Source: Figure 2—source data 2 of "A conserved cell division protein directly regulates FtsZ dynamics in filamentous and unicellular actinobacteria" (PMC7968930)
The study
Streptomyces venezuelae is a filamentous bacterium that divides in two ways: occasional cross-walls in growing hyphae, and many septa along sporulating hyphae, which become spores. Both need FtsZ, a tubulin-like protein that assembles into Z-rings at division sites. The authors study SepH, a protein of previously unknown function whose gene is a target of two sporulation regulators, using deletion mutants, microscopy and biochemistry.

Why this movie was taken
It is the image series behind a kymograph of FtsZ during sporulation-specific division in the mutant; a matching series exists for wild type. The strain (MB750) lacks sepH and carries an extra copy of ftsZ-ypet under its native promoter. Grey signal is FtsZ-YPet fluorescence. Hyphae grew in a microfluidic chamber at 30 °C; the selected hypha was computationally straightened to lie horizontally, and parts of neighbouring hyphae may be visible. Single panel, 47 frames, 10 min apart, printed clock 0 to 460 min. Scale bar 2 µm.

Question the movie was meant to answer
How is FtsZ distributed along a hypha lacking SepH, and how does this change over time?

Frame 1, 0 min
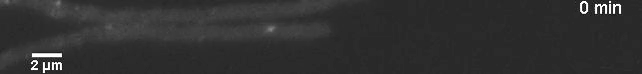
The hypha filmed here is a long, multigenomic cell that grows by adding wall at its tip, and FtsZ is the protein that decides where it will be partitioned. FtsZ binds GTP and polymerises into short, membrane-tethered filaments. In Streptomyces these form scattered rings for cross-walls during growth, whereas in a sporulating hypha, as known from wild type, rising FtsZ levels feed dynamic filaments that settle into a regular ladder of Z-rings, which guide near-synchronous septation into spores. SepH is missing from this strain, so the movie tests whether that ladder can still form, and how evenly and stably, without it. FtsZ-YPet is an extra copy under the native promoter, so its brightness reflects both ftsZ expression and local assembly.

At this point the hypha appears to be still in its vegetative state. FtsZ-YPet is low and mostly diffuse through the cytoplasm, with no ladder. One compact focus sits roughly 4 µm behind the tip, probably a small FtsZ assembly or a nascent cross-wall ring, although one frame cannot show whether it will last. The fainter spot enlarged in the close-up, farther back where hyphae lie together, is barely above the diffuse pool and cannot be confidently called a ring.

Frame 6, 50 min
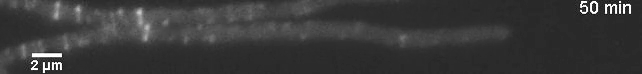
The hypha is shifting from extension toward division. Its tip advances about 12 µm, but growth slows from roughly 3 µm per 10 min at first to just over 1 µm in the last step, as expected when a hypha commits to sporulation. The diffuse FtsZ-YPet pool brightens meanwhile, probably because sporulation regulators are raising *ftsZ* expression.

FtsZ now assembles repeatedly but does not hold its sites. Bands and patches in the older part of the hypha appear in one frame and are gone or elsewhere in the next, so filaments seem to form and disassemble within 10 min. By 50 min brighter bands span the hyphae, some with stronger edges as expected of a ring seen side-on, but spacing is irregular and the newest several micrometres by the tip lack them. The focus at 0 min vanished by 10 min, so it was transient rather than a lasting cross-wall ring. Wild-type filaments are also mobile before the ladder forms, so this instability cannot yet be attributed to losing SepH.

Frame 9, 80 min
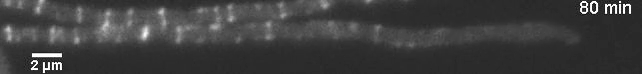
The hypha is now doing two things at once: extending at its tip and assembling FtsZ behind it. The tip gains another 4.6 µm at a steady 1.4–1.6 µm per 10 min, about half its initial rate, so growth has slowed but not arrested.

FtsZ-YPet bands now reach farther forward. At 60 and 70 min the middle of the hypha holds mostly diffuse patches, but by 80 min several cross-bands stand there at uneven intervals, leaving about 13 µm behind the tip without distinct bands. They probably form as FtsZ concentration passes an assembly threshold, though their persistence is untested.

Some assemblies now last. The band in the older part condenses by 60 min into an intense compact focus that holds through 70 min and weakens by 80 min, perhaps a constricting cross-wall ring or a filament cluster. A basal ring brightens, and several bands in the neighbouring hypha persist, so SepH is not strictly required for FtsZ bands to form and last tens of minutes.

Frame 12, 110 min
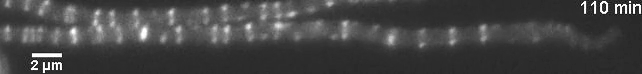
FtsZ assembly is now spreading toward the tip as extension slows. The tip gains roughly 2.5 µm in total, with well under 1 µm in the last 10 min, although the dim, curved apex makes its end hard to place. One band forms by 100 min, about 3 µm behind the former front band. Three more appear together by 110 min in what had been diffuse cytoplasm, about 2 µm apart. Such sudden, parallel appearance suggests this stretch crossed an assembly threshold, rather than rings being laid down one by one behind the tip. The apical 9 µm still lacks clear bands.

Persistence varies between sites. The former front band brightens, tilts and then condenses, probably as filaments rearrange around the membrane, while a bright basal band at 90 min dims by 100. Older regions also hold crowded bands beside wider gaps, so the pattern is not yet an even ladder. The compact focus stays bright and fixed, so its dip at 80 min was not the start of its disassembly.

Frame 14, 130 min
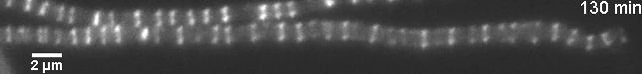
FtsZ assembly has now reached the apex, while extension has nearly stopped: the tip gains only about 0.5 µm in 20 min. Two bands form near the tip by 120 min. By 130 min the apical 5 µm holds about five assemblies roughly 1 µm apart, close to spore length, while the stretch just behind contains mostly faint patches. Assembly therefore did not simply sweep forward; the tip probably crossed its own threshold once growth slowed.

The three bands that appeared together at 110 min hold position, so some sites are fixed within one frame. They sit about 2 µm apart, though, and little more than faint patches fill the gaps. The condensed former front band instead vanishes by 120 min. An intense one-sided focus appears about 1 µm nearer the base and spreads into a tilted band by 130 min; filaments either moved or disassembled and regrew there. The older hypha and its neighbour show near-regular runs broken by gaps, so without SepH local ladders form, but unevenly.

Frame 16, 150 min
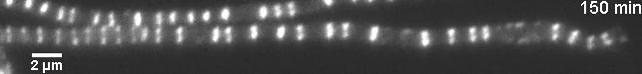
FtsZ is consolidating from mobile assemblies into stable rings over much of the hypha, while the tip shows no measurable extension. From the middle toward the tip, most bands keep their position and brighten. The signal between them dips only slightly while total FtsZ-YPet in the hypha still climbs, so the rings probably grow mainly on newly supplied FtsZ, with at most a small drawdown of the diffuse pool. One faint patch becomes a two-edged band by 140 min and brightens again by 150, as expected of a ring seen side-on, so some faint patches between bands were ring precursors.

Without SepH the spacing stays uneven: some rings sit under 1 µm apart, yet a stretch of about 4.6 µm behind the apical bands holds only scattered, membrane-side patches. FtsZ is present there, but it is not being gathered into a ring.

The older part remains unsettled. One intense assembly appears at 140 min and disperses by 150, and the long-lived compact focus fades into weaker bands, favouring a filament cluster over a constricting cross-wall.

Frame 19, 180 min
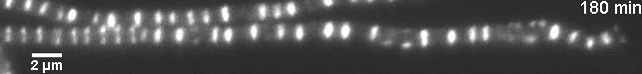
FtsZ placement is now largely fixed, but the amount of FtsZ at each site is not. Nearly all rings from the middle toward the tip keep their positions through 180 min, and the tip does not extend. Several rings become brighter and more compact, but one near the middle of the apical half returns to a two-edged band by 180 min, so compaction alone does not show constriction.

Ring strength still fluctuates. In the neighbouring hypha, one ring fades and partly recovers at the same place; of two rings under 1 µm apart, one dims as the other intensifies. Such sites probably exchange subunits through, and compete for, a shared pool.

The older stretch now holds a fairly regular, dim ladder about 1 µm apart, more settled than at 150 min. Farther forward, gaps of roughly 3 and 4.6 µm persist: membrane-side patches shift between frames, including a bright one-sided patch at 180 min, but form no ring. Without SepH, FtsZ there assembles but probably fails to organise into a stable ring.

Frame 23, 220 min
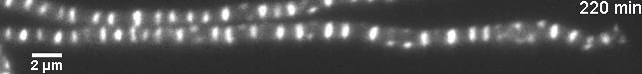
FtsZ is being redistributed among sites that mostly stay where they are. In the older hypha, the dim, even ladder becomes unequal: individual rings brighten and condense at different times, and several then dim again. By 220 min some strong rings alternate with weak ones about 1 µm away. One two-edged ring fades by 190 min and barely recovers, leaving nearly 2 µm between its neighbours, both of which strengthen at that moment. The sites have thus settled in position but not in content. Immediate neighbours tend to change in opposite directions, more distant rings do not, which fits local competition for FtsZ; matching wild-type rings do the same, so this need not come from losing SepH. Without septum or membrane labelling, dimming cannot be read as completed constriction.

Rings nearer the tip are steadier, though one apical ring breaks into two patches by 220 min. The two large gaps remain. In one, two foci hold to the same side of the membrane from 200 to 220 min without becoming rings, so FtsZ clusters can persist there; what probably fails is closing or aligning them around the circumference.

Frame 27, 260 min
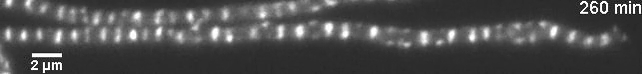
The hypha keeps most of its FtsZ sites but is still moving FtsZ between them, and some established rings are now weakening. In the older part, one compact ring dims sharply by 230 min just as a fragmented ring about 1 µm away condenses into an intense focus, which holds to 260 min. This near-exchange fits competition for a shared pool, though it does not prove subunits passed directly between them. Farther forward, two bright rings become diffuse, uneven patches by 260 min, so even long-occupied sites are not secure. The neighbouring hypha's rings also fade, with more signal between them, suggesting disassembly, although slight defocus could contribute.

The two large gaps remain ringless. In the smaller one, FtsZ foci now line both sides of the membrane without aligning into a cross-band, so confinement to one side is not the obstacle; organising clusters into a single ring probably is. The apical ring that broke into patches partly regroups by 240 min.

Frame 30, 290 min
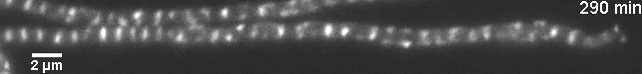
Z-ring loss has spread to the apical half while the older hypha's ladder holds, so FtsZ is now disassembling region by region. Ahead of the smaller gap, one ring loosens by 280 min and another becomes a diffuse patch. The ring between them stays bright then, but disperses by 290, and the two assemblies nearest the tip also blur. Signal spreads between former sites as filaments probably return to a diffuse pool; nearby sharp foci argue against defocus alone. Ring loss is not in itself a mutant trait: in the matching wild-type series every ring loosens near-synchronously, about two hours after forming, and wild-type rings elsewhere also disassemble after about 2 h [PMC8748795]. What differs here is the uneven timing. These losses could be completed or abandoned divisions.

In the older part, the intense focus relaxes into an ordinary band by 270 min, leaving a more even ladder, so it was not a terminally constricted ring. Just ahead, one ring fades while neighbouring patches become irregular, then regroup into a compact, tilted assembly by 290 min. Without SepH, sites can still be refilled. The two large gaps stay ringless.

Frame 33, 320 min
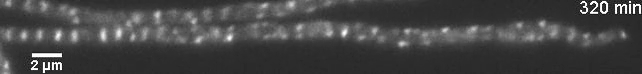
Z-ring loss is now moving back from the apical half toward the older hypha. Ahead of the middle, almost every band breaks into membrane-side foci or diffuse signal. The two brightest mid-hypha rings, about 1 µm apart, part ways: one loosens into a diffuse patch between 310 and 320 min, while its neighbour stays compact. Farther back, one ring flares at 300 min and is diffuse by 320, so brightening does not predict survival. The tilted assembly that regrouped by 290 min loses half its signal within 10 min, leaving a one-sided focus; that refilling was brief.

About seven strong rings nearest the base still hold their sites; one dims at 300 min but recovers. The neighbouring hypha also loses rings, suggesting a shared developmental change.

FtsZ-YPet persists between former sites, so filaments are probably depolymerising faster than FtsZ is removed. Breakup into uneven, patchy bands does not show that division failed here: the wild-type ladder passes through the same patchy stage. Without a septum marker, finished and abandoned sites cannot be told apart, but the staggered loss, over tens of minutes from region to region, contrasts with the near-synchronous wild type.

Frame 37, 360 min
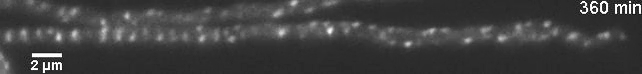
The hypha is now split in behaviour: FtsZ keeps its sites near the base but cycles through short-lived assemblies toward the tip. The basal rings hold position, though two of the brightest weaken by 360 min, so the sites outlast their FtsZ content. Just ahead, irregular membrane-side foci give way at 360 min to a dim series of bands roughly 1 µm apart; FtsZ there can still reassemble at division spacing, though one frame cannot show that it will last.

The compact mid-hypha ring that survived at 320 min weakens by 330 and is gone by 340, while the neighbour that had just loosened regroups at its old position by 330, dips at 350 and is bright again at 360. About 4 µm behind the lost ring, another former ring site refills at 330 min and persists through a dip. Old sites therefore remain preferred after their rings break up, perhaps because site markers or septa stay behind. Farther forward, foci and a membrane-side streak appear and vanish between frames without rebuilding a ladder. FtsZ-YPet has fallen to nearly half its peak, so dwindling FtsZ, finished septa or poor ring organisation could each explain this. The tip remains arrested.

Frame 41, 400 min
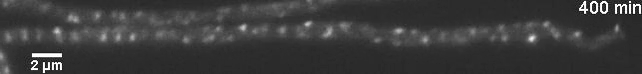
FtsZ keeps assembling and dispersing between frames 10 min apart, without restoring the ladder. The dim series that returned just ahead of the basal rings at 360 min is already smeared by 370 and remains irregular patches and tilted bands, so that recovery of division spacing did not last.

In mid-hypha, the assembly behind the bright focus disperses by 370 min as another appears about 1 µm forward. One-sided clusters follow, and by 400 min a compact assembly is back near the original place. Along the hypha, what remains still falls preferentially on old ring sites, so these positions favour FtsZ even when filaments turn over. The brighter focus ahead lasts until 390 min, then loosens.

Most basal sites also persist, but one ring flares at 370–380 min and then weakens, while another becomes one-sided by 400. Toward the arrested tip, membrane-side foci reshuffle almost every frame. The wild-type hypha shows similar scattered, mobile foci after its ladder has gone, so this late behaviour is probably a normal phase of FtsZ turnover rather than a failure specific to losing SepH; whether septa have formed anywhere remains unresolved in this hypha.

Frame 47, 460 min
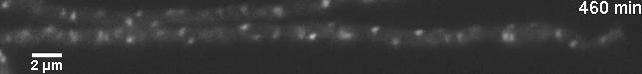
The hypha has now lost its last clear Z-rings, yet FtsZ is still polymerising. The basal ladder dims at 410 min and partly refills at the same positions by 420, but by 440 it has broken into diffuse signal and scattered foci and is not rebuilt by 460, although weak signal near the base still tends to sit on old sites. Sharp foci elsewhere at 440 min argue against defocus.

In mid-hypha, a one-sided cluster stretches at 410 min into an oblique streak about 1 µm long, then disperses. At 430 min two foci face each other across the hypha, as in a ring seen side-on, but only one remains by 440. Another one-sided focus holds its place for the whole hour, so clusters can last without becoming rings.

Without SepH, this hypha built a ladder with uneven spacing and timing; its dispersal into foci is shared with wild type. In a companion movie of the same mutant, hyphae whose rings disperse this way later round into spore chains, while a ringless stretch about 4 µm long stays one undivided compartment. Here, ringed sites therefore probably completed septa and the two gaps probably did not, but with no septum marker and no clear compartment boundaries this remains an inference.

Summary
FtsZ polymerises on the membrane into filaments, and gathering them into Z-rings marks division sites. At 0 min this *sepH*-deleted hypha held little, mostly diffuse FtsZ. Over the next 130 min its tip extended by 20 µm and then nearly stopped, while FtsZ rose, probably through developmental induction of *ftsZ*. Bands first came and went within 10 min, then appeared in groups, including three together at 110 min; assembly reached the apex by 120–130 min.

From about 150 to 220 min many rings held fixed sites. Total FtsZ-YPet peaked near 200–210 min, and the signal between rings dipped only slightly at about 150 before rising again, so the rings probably grew mainly on newly supplied FtsZ. Spacing and intensity remained uneven, and two stretches stayed ringless. From 260 min rings loosened into foci and diffuse signal, mainly in the apical half by 290–320 min, with brief refilling at old sites. The basal ladder lasted until about 420 min and had broken up by 440. At 460 min, with less than a third of the peak signal left (FtsZ loss, bleaching or both), FtsZ still formed scattered foci. Whether septa formed was not visible.

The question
Without SepH, FtsZ still forms rings and local ladders, but they are irregular along the hypha and in time. About 28 rings stand 0.7 to 4.6 µm apart, with spacing about three times as variable as in the matching wild-type hypha (19 rings, 0.9 to 1.9 µm). Wild-type rings reach half strength within 130–150 min and fall back within 250–280 min; here those times spread over roughly 110–210 and 260–390 min, and a typical ring lasts about 160 rather than 120 min. Dispersal into membrane-side foci, by contrast, also happens in wild type.

The movie answers this clearly for one hypha, with 110, 220, 320 and 460 min as key frames, and one wild-type hypha to compare. SepH is known to stimulate FtsZ filament assembly [PMC8748795], which would fit slow, uneven ring formation, but more hyphae and a septum marker are needed. In a companion movie of the same mutant, hyphae form spore chains after their rings disperse, so most ringed sites here probably completed division.

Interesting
First, FtsZ foci persist in ringless gaps, on one side from 200 to 220 min and on both sides of the smaller gap by 260. Clusters may form there without closing or aligning around the circumference. In the companion mutant movie a similar gap stays a single compartment about 4 µm long, so missing rings probably mean missing septa. I am fairly sure of the pattern, less of the cause. Super-resolution imaging with SepF or SsgB co-labelled would test it, with and without SepH.

Second, immediate neighbours brighten and dim in opposition, as at 180 and 230 min, while rings farther apart do not. This suggests local competition for subunits. Confidence is fairly good, and because wild-type rings do the same, it is probably a general property of the ladder. FRAP, faster imaging and titrated *ftsZ* expression would test it.

Third, basal rings outlast apical ones (about 200 against 160 min) and refill at the same positions (420 min). Many also reached full strength later, so they may simply run behind, or older regions may carry firmer positional landmarks. The order of loss is clear in this hypha; the explanation is a guess. Membrane or wall staining, nucleoid labelling and tracking many hyphae would distinguish these.

